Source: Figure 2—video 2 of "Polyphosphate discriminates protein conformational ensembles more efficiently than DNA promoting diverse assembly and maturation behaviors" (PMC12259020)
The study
The authors mix the purified DNA-binding domain of the E. coli cytidine repressor (CytR), or mutants with more or less folded structure, with one of two negatively charged polymers, polyphosphate (polyP) or DNA. They ask what assemblies form, what their material properties are and how they change with time.

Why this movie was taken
It belongs to the basic description of the assemblies made with polyP. There are no cells; this is an in vitro sample in a sealed glass flow chamber. The protein is the double mutant A29V/A48M (DM), which is folded and compact in solution. Red is NHS-rhodamine attached to the protein (about 10% of the molecules labelled, according to the methods), so red shows where protein is; polyP is not labelled. Usual conditions were 90 µM protein and 22 µM polyP, pH 7, imaged at room temperature with a 100× objective, early after mixing. Single panel; the yellow arrowhead is an added annotation. Frame interval and scale are not given, and many frames are repeats.

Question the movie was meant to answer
How do the protein–polyP assemblies behave over time, singly and when close to one another?

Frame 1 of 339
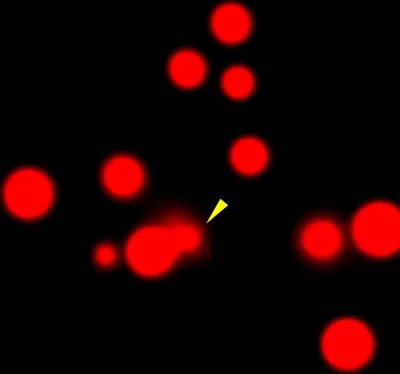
The DNA-binding domain of CytR normally uses its positively charged surface to hold the phosphate backbone of DNA; here polyP, a flexible chain of phosphates, offers the same kind of charge without a base sequence. Each chain can bind several proteins and each protein probably touches more than one chain, so the mixture can separate into a dense protein–polyP phase and a dilute solution, helped by release of counterions. DM is folded and compact, so this assembly does not need a largely unfolded protein.

Separation has already happened: rhodamine-labelled DM is concentrated in about a dozen discrete bodies, with little signal between them. Most are round, as expected if surface tension shapes a liquid, although a round outline alone cannot prove fluidity. The signal looks saturated, so it cannot show whether protein is evenly packed inside, and polyP is unseen.

The test is what happens when assemblies meet: liquids should merge and relax to one sphere, whereas gels or solids should stick and keep their shapes. At the arrowhead, a large body adjoins a smaller, blurred one. They may be touching or starting to fuse, but the smaller one is partly out of focus and could simply lie at another height.

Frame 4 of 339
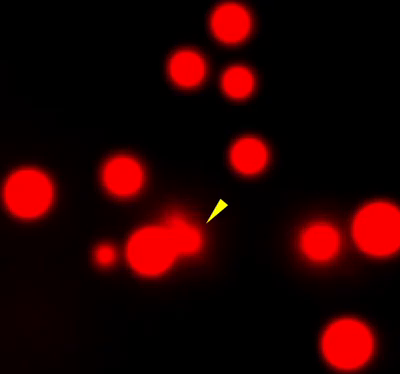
The droplets by the arrowhead are still jostling rather than visibly coalescing. The smaller body has shifted slightly along the flank of the large one, and the haze above it has sharpened into a second lobe. So at least two small protein-rich bodies probably sit here, not the single one I described earlier, with the upper one moving toward the focal plane. The large droplet keeps its round outline, whereas liquid flowing in through an open neck should already be distorting or enlarging it. A thin film of dilute solution may still separate them, or they may only overlap at different heights.

The droplet beside the large one at the edge of the field has also drifted a little away from it, while most others stay put. The mobile, blurred bodies are probably suspended and moving by Brownian motion or weak flow, and the stationary ones are probably resting on the glass. Neither fluidity nor gelation is shown yet.

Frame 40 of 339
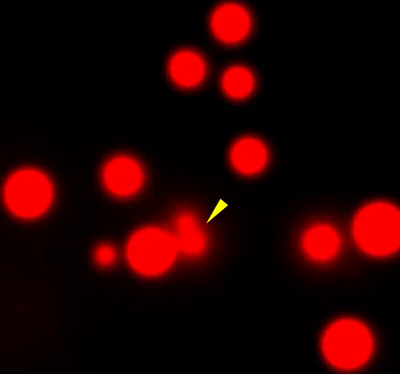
The small droplets at the arrowhead are still moving as separate bodies, and none has yet coalesced with the large one. The two lobes suggested earlier are now clearly two droplets. They shifted against each other, briefly looked like one elongated body, then became distinct again, and the upper one now has a dark notch between it and the large droplet. Once a liquid neck opens, surface tension should widen it, so this reversible overlap fits droplets at different heights, or ones kept apart by a thin film of dilute solution. The pair's persistence suggests weak adhesion or confinement near the large droplet, but lingering together does not show gelation.

The droplet near the edge of the field wanders back and forth, now slightly nearer its large neighbour, so its earlier move away was probably Brownian jitter rather than steady drift. Isolated droplets keep their size and place, with no visible growth or ripening over this interval.

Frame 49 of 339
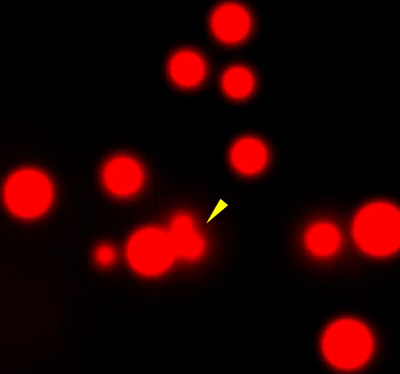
The two small droplets have settled closer against the large one, but fusion is still not demonstrated. The upper droplet has moved inward and sharpened, probably by sinking or rising toward the focal plane. The dark notch between it and the large droplet has largely filled with DM signal. That could be a first liquid neck, but overlapping blur between saturated droplets would fill the gap in the same way.

The shapes argue against advanced coalescence: all three lobes remain distinct, and the large droplet keeps its size and its round free edge. If the protein–polyP phases had joined, surface tension would be expected to widen the neck and pull the lobes in, at a rate set by the viscosity. The droplets are therefore probably still separated by a thin film of solution or only just touching.

The mobile droplet near the field edge also moves slightly and loses some of its halo, consistent with continued Brownian motion in depth as well as sideways.

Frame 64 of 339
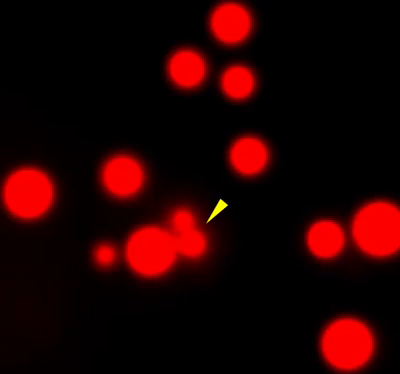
The small droplets are separating again, so the signal that filled the gap in the last note was most likely overlapping blur or brief contact, not a liquid neck that had committed to fusion. The upper droplet has moved outward from the large one and become fainter, as if leaving the focal plane, and the notch beside it has reopened. The lower droplet has also shifted outward, and its link to the large droplet has narrowed. A merged liquid would have to form new surface to pull apart like this, which is unlikely under thermal jostling alone. A thin film of dilute solution probably still separates the protein–polyP phases, perhaps helped by like net charge on their surfaces, though the movie cannot test that.

Near the field edge, the mobile droplet makes a different kind of contact. Early in the interval it moves toward its large neighbour and its edge turns crisp, then its sideways wandering stops, although it does not join that neighbour. It has probably landed on the glass and stuck there. By the end it is already a few percent wider, with its centre nearly fixed. Isolated droplets are unchanged.

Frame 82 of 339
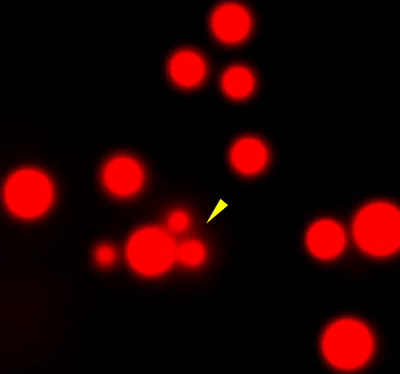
The two small droplets are parting from each other while both stay beside the large one. The lower droplet slides around the large droplet's flank and the upper one shifts the other way, opening a dim gap between two round bodies that had overlapped. They leave no visible strand or stretched neck, so the small droplets had almost certainly not fused. Lasting adhesion between them, as expected for sticky gel particles, also now looks unlikely.

The lower droplet's sideways travel suggests that it is not rigidly bonded to the large one. It keeps roughly the same distance from the large droplet's centre and stays round, so the DM signal bridging them is still better explained by near-contact or overlapping blur than by a growing liquid neck. A thin solution film would allow such sliding, and slow drainage through that film, or a weak attraction, could keep the droplets close.

The droplet that landed near the field edge stays fixed but widens by about 7%. Its edge was already crisp when it stopped, so it is probably spreading on the glass, as a wetting liquid would, more than still settling into focus. Other stationary droplets hold their sizes and positions, so there is no flow across the whole chamber.

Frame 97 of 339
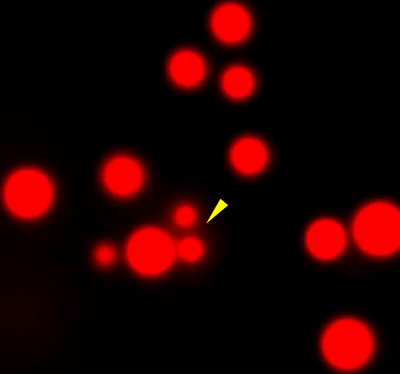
The upper small droplet has moved well clear of the large one, so their long association was not a bond or a fusion neck. The lower droplet first slid back around the large droplet's flank, closing part of the gap to the upper one. The upper droplet then moved outward, leaving clear dilute solution beside the large droplet and no strand of DM signal stretched between them. Both recovered complete round edges, which argues against sticky, gel-like adhesion between this pair and weakens my earlier idea of attraction or confinement.

The lower droplet stays close to the large one, but a faint dim seam now separates them where the signal had looked continuous. This supports a thin solution film or a height difference over an open neck. The upper droplet is also sharper, so it probably moved in depth as well as sideways, as Brownian motion would allow. Isolated droplets are unchanged. Failure to fuse so far says more about how these surfaces meet than about how fluid their interiors are.

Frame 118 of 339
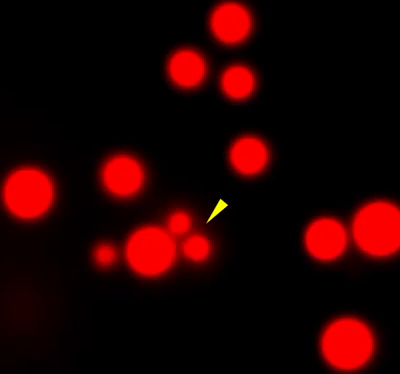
The two small droplets have swapped roles: the lower one has come off the large droplet, while the upper one has returned to its flank. The lower droplet stayed close for most of the interval, then moved outward late on, leaving a dark gap and a complete round edge. No DM strand stretched across the gap, so this pair had almost certainly not fused either, and the seam seen earlier was probably a thin film of solution rather than an open neck seen from above.

The upper droplet's excursion was only temporary, and its blurred edge again meets that of the large droplet. Such returns are expected of Brownian motion, especially since squeezing solution through a narrow gap slows droplets both approaching and leaving; weak attraction is again possible. Its new contact is no better evidence of fusion than the earlier ones, as all three droplets keep round outlines and similar sizes.

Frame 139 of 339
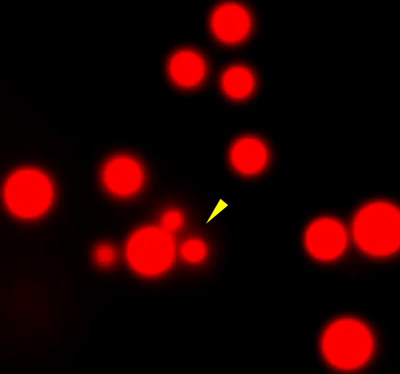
The upper small droplet comes back to the large one after another brief separation, and this is its closest approach in this interval, though fusion is still not shown. It first backs off and softens, opening a dim gap, then returns and slides around the large droplet's flank, away from the lower droplet. DM signal now joins the two continuously. That could be a young liquid neck, but similar bridges have already reopened, and the small droplet remains a distinct lobe of similar size.

The lower droplet jostles independently and ends slightly nearer the large one, with solution still visible between them. The two small droplets are therefore not moving as a linked pair. The large droplet stays put and round throughout, as expected if it rests on the glass while its neighbours diffuse. Repeated encounters without merging suggest that a barrier at the surfaces, probably an undrained solution film or charge repulsion, limits coalescence; differences in height could also prevent real contact.

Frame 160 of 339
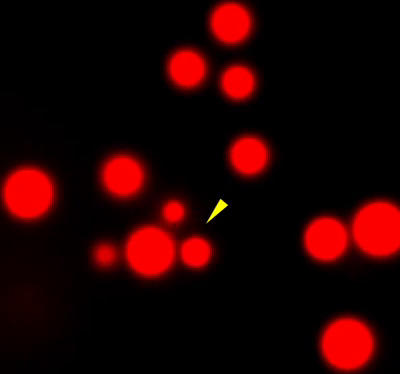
The upper small droplet comes away from the large one again, so its closest approach in the last note was another near-contact and not a fusion neck. It withdraws steadily, and the DM signal between them fades to a dim gap with no drawn-out strand. Both droplets end as complete circles, the upper one sharper, so it probably also moved in depth.

The lower droplet has probably landed on the glass. Its surrounding haze first shrinks to a crisp, slightly narrower outline, then its sideways jostling stops abruptly midway through the interval, and only afterwards does it widen, by about a fifth from its narrowest. This repeats what the droplet near the field edge did after it stopped. A sphere merely settling toward focus should keep jostling and grow sharper as it widens; a fixed centre and an edge that stays equally crisp fit a liquid droplet wetting the glass better. Real growth as a sphere would nearly double its volume, yet neither neighbour visibly shrinks and no droplet is seen joining it; fusion with an unseen droplet above or below remains possible. Its width is therefore a poor measure of volume. Other droplets are almost unchanged.

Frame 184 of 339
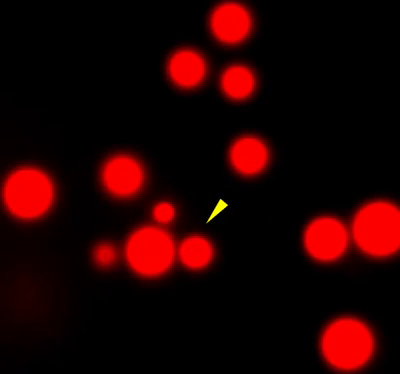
The upper small droplet moves back toward the large one, then slides around its flank, away from the lower droplet, without joining it. After its early approach it keeps almost the same distance from the large droplet's centre and stays round, with a faint dim seam at the end, so a lubricating solution film still fits better than a liquid neck. Its sharper edge suggests motion in depth too.

The lower droplet stays fixed but widens by about another tenth, narrowing the gap to the large one. Its edge gets no sharper as it widens, so spreading on the glass still fits better than settling into focus. Transfer from the large droplet is unlikely. Coarsening by diffusion would normally feed the larger droplet at the smaller one's expense, and supplying this much protein–polyP would narrow the large droplet by about 2% if both were spheres, whereas its width changes by less than 1%. Isolated droplets keep their places and nearly their sizes.

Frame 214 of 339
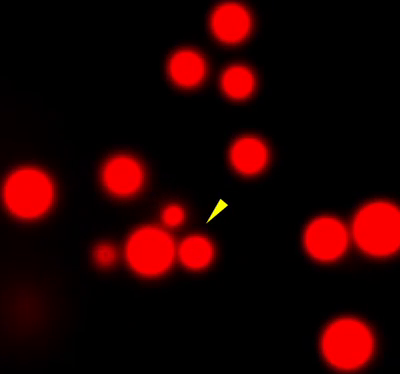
The upper small droplet keeps wandering around the large one without fusing. It first moves in until DM signal bridges the pair, then backs off to a dim gap and slides around the flank toward the lower droplet, reversing its last excursion. Another reversible bridge, with no drawn-out strand, again fits near-contact or blur better than a liquid neck.

The lower droplet remains fixed, and its widening has slowed to a few percent. Steady slowing is expected of a liquid approaching its resting contact angle on glass; growth by taking up protein–polyP would not explain why it stopped moving. Only a narrow dim seam separates it from the large droplet, so this pair may now have time for the solution film to drain, although rupture is not visible.

The smallest stationary droplet, on the large droplet's other side, keeps its place but has been fading slowly, and its centre is now slightly darker than its rim. Defocus or bleaching could do this. A very faint, broad haze away from the group shifts and brightens slightly, probably a suspended droplet approaching focus. The other droplets keep their sizes and positions.

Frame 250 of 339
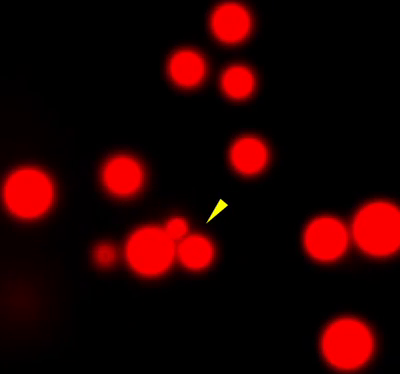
The upper small droplet has dropped into the crevice between the large droplet and the settled lower one, so it is now very close to both. It first stayed off the large droplet while sliding toward the lower one, with dilute solution visible between them. Then, late in the interval, it moved in quickly and crossed the gap. Its outline now abuts the large droplet's rim, but a faint seam persists and it remains a distinct, round lobe, so this is probably close contact across a thin solution film rather than fusion. It dims very slightly, so part of the overlap could come from a change in height.

The crevice may hold it longer, because solution must escape from two narrow gaps before it can leave or the films can drain. The lower droplet stays fixed and has almost stopped widening, as expected if it is nearing its final spread on the glass. The distant haze drifts and fades slightly, so its earlier apparent approach to focus did not continue.

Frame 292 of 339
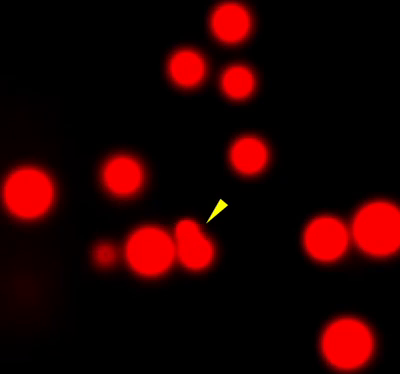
The upper small droplet has joined the settled lower one, the strongest candidate for fusion so far. It first pressed deeper into the crevice, sharpened and backed outward, still wandering and with a seam visible around it. Late in the interval it moved abruptly onto the lower droplet, by about three-quarters of its own radius, and the seam disappeared, leaving one pear-shaped DM-rich body. This is a larger hop than its usual jostling, as expected if the solution film ruptured and surface tension pulled the protein–polyP phases together.

The centres are now closer than the two outlines would allow for separate spheres side by side. The pair overlapped as deeply near the start and came apart, but the upper droplet was then blurred and probably at another height; now both are crisp, so similar heights and real contact are more likely. The broad neck and nearly straight flank add little, because overlapping blur between saturated droplets would also fill a notch. Landing on the glass against its neighbour is the main alternative to fusion. Relaxation to one sphere would settle it.

I expected the lower and large droplets might join first, but a dim gap still separates them.

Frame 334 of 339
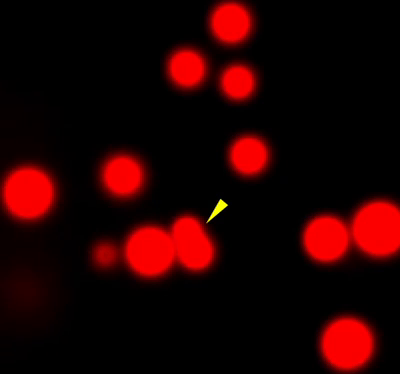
The two small droplets stay joined, but they do not behave like a liquid pair relaxing into one sphere. The upper lobe's wandering has stopped completely, and the two centres keep their separation throughout. The upper lobe widens by about a quarter, fastest early on and then ever more slowly, which fills the step on the pair's outer flank. The pair therefore becomes slightly longer, not shorter.

Through an open neck, the smaller, more curved lobe should empty into the larger one; instead it widens while the lower lobe keeps its size. The droplet near the field edge and the lower droplet also stopped, stayed crisp and widened by similar fractions without joining anything. The simplest reading is that the upper droplet has landed and is spreading on the glass, so the smoother flank is not by itself evidence of fusion.

The droplets may still have coalesced where they touch, with adhesion to the glass holding the lobes apart; high viscosity or partial gelation could also slow relaxation. With no time scale, I cannot call this arrest. A faint seam still separates the pair from the large droplet.

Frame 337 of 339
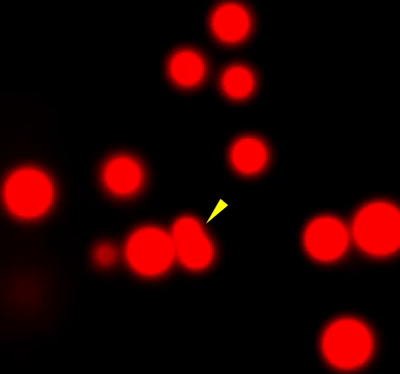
The joined droplets do not change visibly: the pear-shaped DM-rich body keeps both lobes, and the faint seam to the large droplet remains. A faint suspended body elsewhere shifts and brightens only slightly. With repeated frames, very little time has probably passed, so this interval alone adds no evidence for arrested fusion or gelation.

The movie therefore ends with the small pair in contact and perhaps coalesced, but not rounded. The best-supported conclusion is that these protein–polyP droplets can meet repeatedly and separate cleanly, so contact alone does not commit them to merging. A draining solution film or charge repulsion probably sets that delay. The best sign of a liquid interior is the way droplets stopped and then widened, probably by spreading on the glass. Only rounding of the pair into one larger body would have shown fusion directly.

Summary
The folded CytR domain (DM) and polyP separate into dense droplets and dilute solution, probably because many positive protein sites bridge negatively charged chains. Droplets are already present at frame 1. Most stay round and in place, probably resting on the glass, while a few drift by what looks like Brownian motion.

Beside one large droplet, two small ones approach, slide and withdraw repeatedly (frames 1–250). DM signal bridges the gaps several times, but each time the droplets part cleanly with no strand between them. A thin solution film, charge repulsion or different heights could prevent merging. Three droplets in turn go through the same sequence: a droplet near the field edge from about frame 52, the lower small droplet from about frame 151, and the upper one from frame 292. Each is crisp by the time its wandering stops, and then it widens ever more slowly, as a liquid landing and spreading on glass would. The upper droplet joins the lower in one abrupt move between frames 289 and 292, forming a pear-shaped body that lasts to the end. Frame numbers are the only clock, so I cannot give rates.

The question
The movie answers this partly. Singly, resting droplets remain discrete and round, without clear growth; newly stopped ones widen by a quarter or more, more likely by wetting the glass than by gaining material. When close together, droplets can meet and separate many times (frames 64, 139 and 214), so proximity does not guarantee fusion. One pair joins by frame 292, with its centres closer than the two outlines allow for separate spheres side by side. Yet the centres then stay the same distance apart, the small lobe widens instead of draining into the larger one, and the pair lengthens slightly. Coalescence held open by adhesion to the glass, or contact without fusion, would both fit. The movie suits liquid-like droplets with delayed fusion, but neither proves complete coalescence nor shows arrest or gelation.

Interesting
1. Landing and spreading. The droplet near the field edge widens by about a quarter without joining a neighbour, so widening does not require fusion. Macromolecular droplets are known to wet and spread on microscope slides because of their very low surface tension (PMC10586374). I am moderately confident; settling through focus is less likely because the edges do not sharpen further as they widen. Side-view or z-stack imaging on bare and passivated glass would test it.

2. Delayed fusion. Repeated clean separation suggests a barrier at the droplet surface, from film drainage or like charge. I am moderately sure of the delay, less of its cause. Optical-trap fusion at different salt concentrations, with zeta-potential measurements, could separate these.

3. A fading small droplet. The one on the large droplet's other side dims throughout and has a darker centre at frame 214. Defocus, bleaching, dissolution or a hollow interior are possible, and saturation could hide bleaching in brighter droplets. Unsaturated z-stacks would distinguish these.

4. Incomplete rounding. The joined pair keeps two lobes from frame 292 to frame 337. Adhesion to the glass is my first guess, with high viscosity, early gelation or lack of true fusion as alternatives; confidence is low. Timed z-stacks on passivated glass, with FRAP across the neck, would test it.

